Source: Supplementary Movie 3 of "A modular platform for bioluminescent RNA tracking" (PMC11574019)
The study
The authors build a split-luciferase reporter for RNA. Two luciferase (NanoBiT) fragments are fused to the RNA-binding proteins MCP (which carries a nuclear localization signal) and PCP; they are designed to join and emit light with the substrate furimazine when both bind a short RNA tag, M-3-P.

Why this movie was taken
It is one of three sample movies following a model transcript, CDK6, in stressed cells. Live HEK293T cells stably expressing the reporter were transfected with CDK6–M-3-P–IRES-GFP (StayGold in the methods) and given sodium arsenite (0.5 mM) with furimazine. Single greyscale panel, understood to be luminescence (bright = reporter light, not fluorescence); 40x oil objective, EMCCD camera. Acquisitions were 90 s each, continuous, stated as 60 min in total; the file has 67 frames, so exact time per frame is unsure. No clock is printed. Scale bar 20 µm. Light also depends on reporter level, transcript level and remaining substrate.

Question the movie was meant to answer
How do the amount and distribution of the luminescence signal in individual cells behave over time during arsenite treatment?

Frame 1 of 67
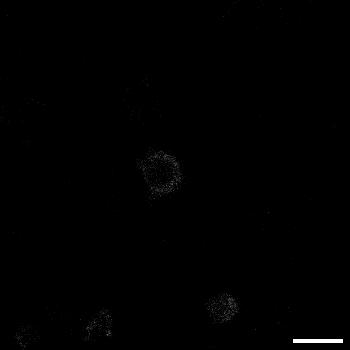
These are HEK293T cells reporting a tagged CDK6 transcript by light. MCP and PCP each carry half of a luciferase; when both bind M-3-P on the same RNA, the halves join and oxidise furimazine. The nuclear localization signal should hold unbound MCP in the nucleus, so cytoplasmic light should come mainly from reporter carried out on exported mRNA, although some RNA-independent joining is possible.

Arsenite is the perturbation. In other work it activates the kinase HRI, which phosphorylates eIF2α and blocks initiation; ribosomes run off, and the freed mRNAs condense with G3BP1 into stress granules within tens of minutes. The movie asks whether CDK6 reporter light changes in amount or gathers into foci.

At the start, the signal is weak and diffuse. The central cell glows as a ring around a darker interior, probably the nucleus, which fits mostly cytoplasmic transcript. A smaller cell below it is lit more evenly, perhaps because it is rounder or its cytoplasm overlies the nucleus. No distinct granules stand out, though at so few photons the speckle could hide small ones. Only a few cells are clearly lit and others barely register, probably reflecting uneven transfection; low light overall could also mean furimazine is still entering.

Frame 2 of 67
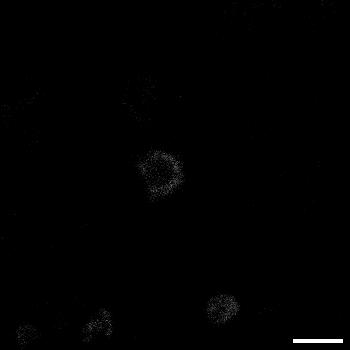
The lit cells give slightly more light after one acquisition, without moving their reporter. The central cell, the rounder cell below it and the two at the lower edge all look somewhat stronger. A rise shared by separate cells within a minute or so fits furimazine still entering and feeding luciferase already assembled on RNA. New CDK6 transcription, export and reporter binding would probably be slower and less synchronous. Still, one step at so few photons could be partly noise, so the trend needs later frames.

In the central cell, light still surrounds a dimmer interior, which supports the earlier reading of mostly cytoplasmic transcript around the nucleus. The cytoplasm remains diffuse, with no spot that persists between the two frames. The tagged mRNA has therefore not visibly condensed, which is unsurprising if arsenite was added only recently, since initiation must first fail and ribosomes run off.

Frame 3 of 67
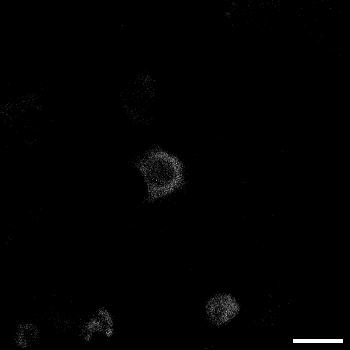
The reporter gives more light again, and the rise is still shared: the central cell, the rounder cell below it and the cells at the lower edge all strengthen, and the faint cell above the central one shows a little more clearly. A second step in the same direction makes noise a weaker explanation and favours furimazine still building up inside cells, although extra reporter assembly is not excluded.

The central cell now shows a more complete cytoplasmic rim, including a thin strip on its concave side and tapered corners, probably because more photons reveal cytoplasm already holding tagged CDK6 RNA. Its nuclear region stays dimmer but not empty; that light could come from cytoplasm above and below, or from some nuclear reporter.

The irregular cell at the lower edge is patchier, with a brighter end. This could be thicker cytoplasm or early RNA clustering, so it must persist before it counts as condensation. Elsewhere the reporter remains diffuse.

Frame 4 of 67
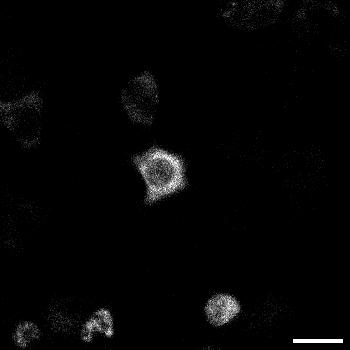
The cells' luciferase output climbs much more steeply over this interval, and it climbs everywhere at once: the central cell, the rounder cell below it, the lower-edge cells and even those barely detectable before. Such a shared jump strengthens the case for furimazine reaching reporter already assembled, since CDK6 transcription or RNA binding would hardly accelerate in step across unrelated cells. A change in detection or display scaling could add to it.

The reporter has not relocated. In the central cell, cytoplasm wraps a sharply bounded, dimmer nucleus, and both regions brighten. The faint cells above and to the left also show darker interiors, so mostly cytoplasmic reporter is not peculiar to one cell. Their weak light probably reflects less tagged RNA or reporter, so the few lit cells at the start were partly a detection limit.

The irregular lower cell now appears as an arch with a knob on each foot, so its bright end is one of several lumps, as expected of a lobed or damaged cell body as much as of RNA clusters. A cell on the upper edge shows small brighter spots at its margin, too faint to interpret yet. No granules are evident in the central cell.

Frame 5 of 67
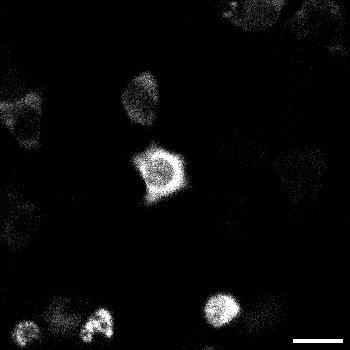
The cells' luciferase output rises steeply again, still in step, and faint cells on the right and left are now emerging from background. Uptake of furimazine by reporter already in place remains the simplest explanation, with new RNA or extra fragment joining a less likely contributor. Very dim cells could carry little tagged CDK6 RNA or only RNA-independent reporter joining; light alone cannot separate these.

The central cell keeps its cytoplasm-rich pattern, and its nuclear region brightens without catching up, so there is no sign of net transfer between compartments. Its rim is nearing display saturation, which could hide small granules there. The rounder cell now shows a dimmer, off-centre area beside a brighter crescent, probably a displaced nucleus, so "evenly lit" was too simple.

At the margin of the upper-edge cell, the small bright spots persist and strengthen. They may be RNA foci, but thick cytoplasm or a membrane bleb is equally plausible. The irregular lower cell resolves into bright lumps around dimmer gaps, the same arrangement that was faintly present before. Because the lumps brighten with the whole cell rather than gathering out of a diffuse pool, they look like cell shape more than condensation under way.

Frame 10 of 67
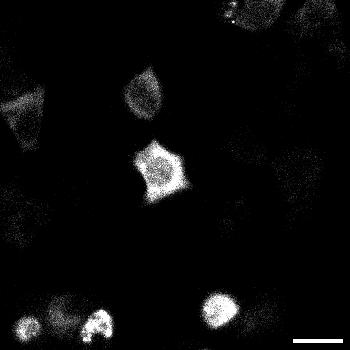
The shared rise in luciferase output has largely ended, and the cells now diverge. The central cell holds its light, the rounder cell below it and the irregular lower cell still gain, the faint cells above and to the left stay flat or dim slightly, and the small lower-left cell has already lost about a quarter of its peak. Furimazine entry has probably levelled off, so local differences in reporter, RNA, cell thickness or substrate use may now matter more.

The cells are also reshaping: the cell above the central one draws in its lower end and tapers at the top, and the central cell's corners sharpen. This probably reflects cytoskeletal movement, though a link to arsenite is not shown.

Tagged RNA still mostly surrounds the nucleus. In the central cell, a bright patch on the concave side persists over several acquisitions, but its broad edges fit thickened cytoplasm as well as early clustering. The upper-edge cell keeps its marginal spots, without similar foci spreading through its cytoplasm, so general condensation is not evident.

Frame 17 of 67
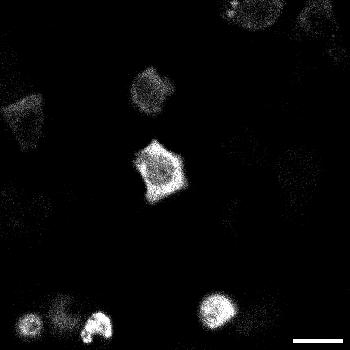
The cells no longer share one course of luciferase output. The central cell loses about an eighth of its light and the left cell a similar share, whereas the small lower-left cell loses nearly half as it draws in its lower tip and rounds. The rounder cell and the cell above fall only slightly, and the irregular lower cell holds, though near-saturation there could hide a change. Furimazine running down, with some luciferase inactivation, could lower all of them, but unequal losses point to extra causes in each cell: reporter or tagged CDK6 RNA loss, thickness, detachment or focus. Light alone cannot separate these.

As saturation eases, the central cell's cytoplasm still looks continuous around its dimmer nucleus. Its concave-side patch stays in place and stands out more clearly. A lone, broad patch favours thick cytoplasm over stress granules, which usually form as many dispersed foci. The upper-edge cell keeps its marginal clumps without spreading foci, but its sharpest point vanished after one acquisition and was probably a camera event. Granule-like condensation is still not evident.

The cell above the central one pushes out a side bulge, withdraws it, then forms another. This probably reflects blebbing or cortical contraction; reporter fills the bulge diffusely, and a link to arsenite remains unproven.

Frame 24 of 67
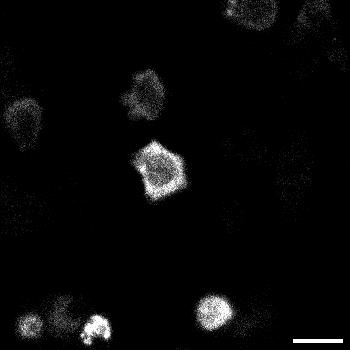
The central cell's luciferase output keeps sliding, by roughly another tenth, while its neighbours change less: the rounder cell and the small lower-left cell dim a little, and the left cell and the cell above hold nearly steady. Furimazine running down could contribute, but a fall led by one cell also allows loss of reporter or tagged CDK6 RNA there, or a change in thickness. In the central cell, the nuclear region dims somewhat more than the cytoplasmic rim, so light is not moving back into the nucleus; less cytoplasm above and below the nucleus could produce the same contrast.

The concave-side patch remains in place as the rim dims, and no other foci join it, so thick cytoplasm still fits better than stress granules.

The cell above withdraws its side bulge, then pushes out lobes on the opposite side, as expected if its cortex contracts and yields at changing sites. Reporter follows each lobe diffusely. The left cell meanwhile loses its sharp upper corners and rounds, probably through partial loss of adhesion or higher cortical tension; arsenite could contribute, but no untreated cells are shown.

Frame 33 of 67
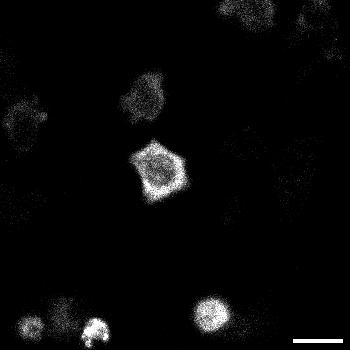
The cells keep reshaping while their tagged CDK6 RNA stays dispersed. The cell above the central one pushes lobes out on one side, then its top, then other sides, with the arrangement changing every acquisition or two. That fits blebbing, in which a contractile cortex yields at one weak point after another. The left cell now forms a bulge too, and it persists, so blebbing is not peculiar to one cell; arsenite is a plausible but untested cause. The rounder lower cell loses its pointed corner and becomes nearly circular.

The central cell's concave-side patch disappears within about two acquisitions, as that side pushes outward and leaves an even rim, so it was probably thickened cytoplasm. The upper-edge cell's marginal spots merge into one, which then broadens into a diffusely lit lobe, favouring membrane folds or blebs over RNA foci.

The central cell's luciferase output stops falling and recovers by roughly a tenth as the cell widens, while the left cell loses over a quarter and most others barely change. Substrate depletion alone would not send neighbours in opposite directions. Reporter remains cytoplasm-rich. By now stress granules often form in other work, but the arsenite start is uncertain, and granules holding a small fraction of this RNA could be lost in the diffuse light.

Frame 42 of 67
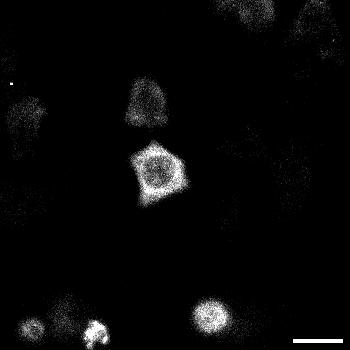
The central cell keeps its tagged CDK6 RNA dispersed while slowly changing shape. Its lower corner draws out steadily into a short taper, unlike its neighbour's rapid lobes, so gradual local protrusion is likelier than a bleb. Reporter fills the taper diffusely. The rim remains continuous and much less saturated than at its peak, making large or numerous RNA granules harder to miss; small ones could still be hidden. The nucleus looks rounder and more sharply bounded, probably because less cytoplasm overlies it or focus shifted slightly, and its dimness argues against net reporter return.

The cell above keeps cycling: lobes form on both sides, then below, then to the left and top, before it settles on a broad, flat base with a brighter corner. That corner lasts only the final acquisitions and probably reflects thicker cytoplasm.

The left cell's bulge persists for several acquisitions, then blurs as its ring pattern breaks up. Luciferase output still diverges: the central cell and the cell above gain about a tenth, the rounder cell slips slightly, and the left cell loses a fifth. Cell spreading, thickness or focus, and changing reporter or RNA, must be acting on top of any substrate depletion.

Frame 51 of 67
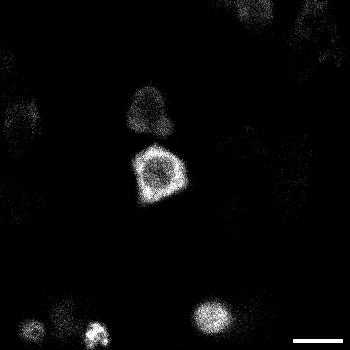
The cell above the central one keeps blebbing and moves toward it by about 3-4 µm, with its tagged CDK6 RNA still dispersed. It pulls in its broad base, bulges briefly to the left, then forms a lower-left lobe beneath a pointed top. A separate lower-right lobe appears next and persists as the top rounds. The base corner dims as the base is pulled in, fitting transient cytoplasmic thickness.

The central cell partly reverses its slow protrusion: its lower taper shortens and broadens, and its concave side straightens, suggesting gentle local retraction. A broad bright area persists where the taper was, as expected if cytoplasm drawn back there is thicker; no compact granules appear. The rim holds its light while the nuclear region dims by about a seventh, so the reporter looks still more cytoplasmic. Thinner cytoplasm over the nucleus, focus, or less nuclear reporter could each cause this.

The rounder and irregular lower cells each lose about an eighth of their light, in keeping with falling substrate, although the central cell does not follow. The irregular cell's lumps keep their places as it compacts toward the edge of the field; vacuoles, lobes or clustered RNA remain possible. The left cell's ring partly returns, so its earlier blurring was probably a shape or focus change.

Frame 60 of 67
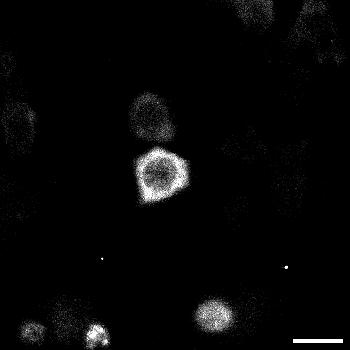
The cell above the central one is still changing shape, but more slowly, as its margin comes close to the central cell. Its lower-left lobe is drawn in first, while the lower-right lobe persists for several acquisitions and then merges into a broad bulge as the notch beside it fills. In other cells, blebs usually retract within a minute or two [PMC4632591], so this one outlasts a classic bleb. Its cortex may be reassembling or contracting weakly, perhaps as stress lowers ATP, though each long exposure could also blend repeated blebs at one site. Reporter fills the bulge diffusely.

The central cell keeps tagged CDK6 RNA in a continuous cytoplasmic rim with no granules resolved. Its rim brightens a little while its nuclear region dims again, which sharpens the contrast without proving that reporter left the nucleus. The irregular lower cell's clumps keep their arrangement, which suits lobes around fixed compartments but doesn't exclude RNA clusters. The sharp points between cells last one acquisition and are probably camera events, not RNA.

The rounder cell, the irregular cell and the cell above each lose about 14-18% of their light. These similar losses fit substrate depletion; the central cell's steady output needs an offsetting cause, such as thicker cytoplasm or more assembled reporter.

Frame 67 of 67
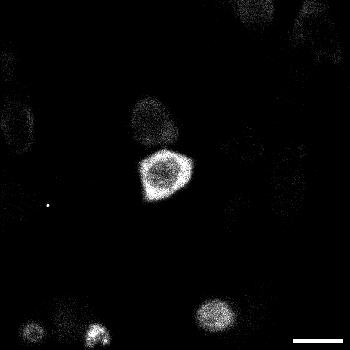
The blebbing has largely quieted: the cell above the central one makes no new lobes and keeps its lower-right bulge through every acquisition. That persistence favours a stabilised protrusion, with cortex rebuilt beneath the membrane, over repeated blebs blended by exposure; lower contractility, perhaps from falling ATP, is a guess. The cell also keeps drifting toward the central cell until their margins nearly touch.

The central cell shifts by a micron or two, becomes more compact and its nucleus looks less round. As its outline shrinks by about 6%, both the rim and the nuclear region brighten, which fits cytoplasm thickening around and over the nucleus better than RNA moving between compartments. Tagged CDK6 RNA stays in a continuous cytoplasmic rim. In the irregular lower cell, a bright knob dims with the rest of the cell but keeps its place and contrast, so a lobe of cytoplasm and a stable RNA cluster both remain possible.

Luciferase output rose in step, then the cells parted: most now fade together, as substrate depletion would predict, but the central cell dipped and recovered nearly to its peak. The cells show no clear stress-granule recruitment of this transcript, though small granules could be hidden. Without a granule marker or untreated cells, the movie cannot show whether granules formed without it.

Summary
The HEK293T cells make light where MCP and PCP luciferase halves join, mainly on tagged CDK6 RNA, and consume furimazine. Arsenite is expected to halt translation initiation and release mRNA that can condense into stress granules. Times are uncertain: 67 frames over 60 min gives about 0.9 min each, but 90 s exposures would give about 100 min.

Light was faint at frame 1, rose together in separate cells through frame 5 (about 4–6 min) and levelled by frame 10 (8–14 min). Furimazine entry explains this best. Then the cells diverged. The central cell lost about a quarter of its light by frame 24 (21–35 min) and recovered to nearly its peak by frame 67. The small lower-left cell lost nearly half of its frame-10 light by frame 17. The rounder lower cell and the cell above faded mainly after frame 42 (37–62 min).

Tagged RNA in the central cell stayed cytoplasm-rich around a dimmer nucleus from frame 1 to 67. The cell above it formed changing lobes until about frame 51 (45–75 min), then kept one broad bulge. No persistent granules were resolved in the central cell.

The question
The movie answers this partly. Total light rises together (frames 1–5), plateaus (about frame 10), then follows a different course in each cell. From frame 42 to 67 the rounder, irregular and above cells each lose about a third of their light, which fits substrate depletion, although the irregular cell also nears the edge of the field. The central cell does not follow. Saturation in its rim makes its recovery a minimum estimate, and spreading, thickening, focus or more assembled reporter could explain it. Of the paper's two other CDK6 movies, one gains light for most of its length and one peaks and fades, so the time course isn't fixed by the treatment. Light can't be read as transcript amount.

Distribution is clearer. The central cell stays diffuse and cytoplasm-rich (frames 4, 17, 42, 67), without stable foci. Its nuclear region dims relative to the rim from frame 24 to 60, so nothing suggests return to the nucleus. Small granules could be missed, and the irregular lower cell's clumps remain ambiguous. Without untreated cells or a granule marker, an arsenite effect cannot be assigned.

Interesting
First, the cell above blebs repeatedly, then stabilises one bulge, and by frame 67 lies about 11 µm closer to the central cell than at frame 17, nearly touching it. Changing cortical contractility or adhesion could explain both. I'm confident of the shape change and approach, but not of arsenite as the cause. Untreated controls, an actin or myosin reporter and a ROCK inhibitor would test it.

Second, the central cell's nucleus is dim but never dark. Its light falls while the cell widens (frames 24–56) and rises again as the cell compacts (frames 60–67). Cytoplasm above and below the nucleus explains that most simply, with moderate confidence; nuclear tagged RNA or RNA-independent joining could add a share. Confocal imaging, RNA FISH and a transcript lacking M-3-P would help.

Third, the irregular lower cell is an arch with bright knobs and gaps from frame 5, and it compacts by frames 42–67 while one knob keeps its place. Clumps present so early, without growing in number, argue for a lobed, vacuolated or dying cell over granules forming during the movie, with low confidence. Membrane, viability and G3BP1 markers alongside the reporter would separate these.

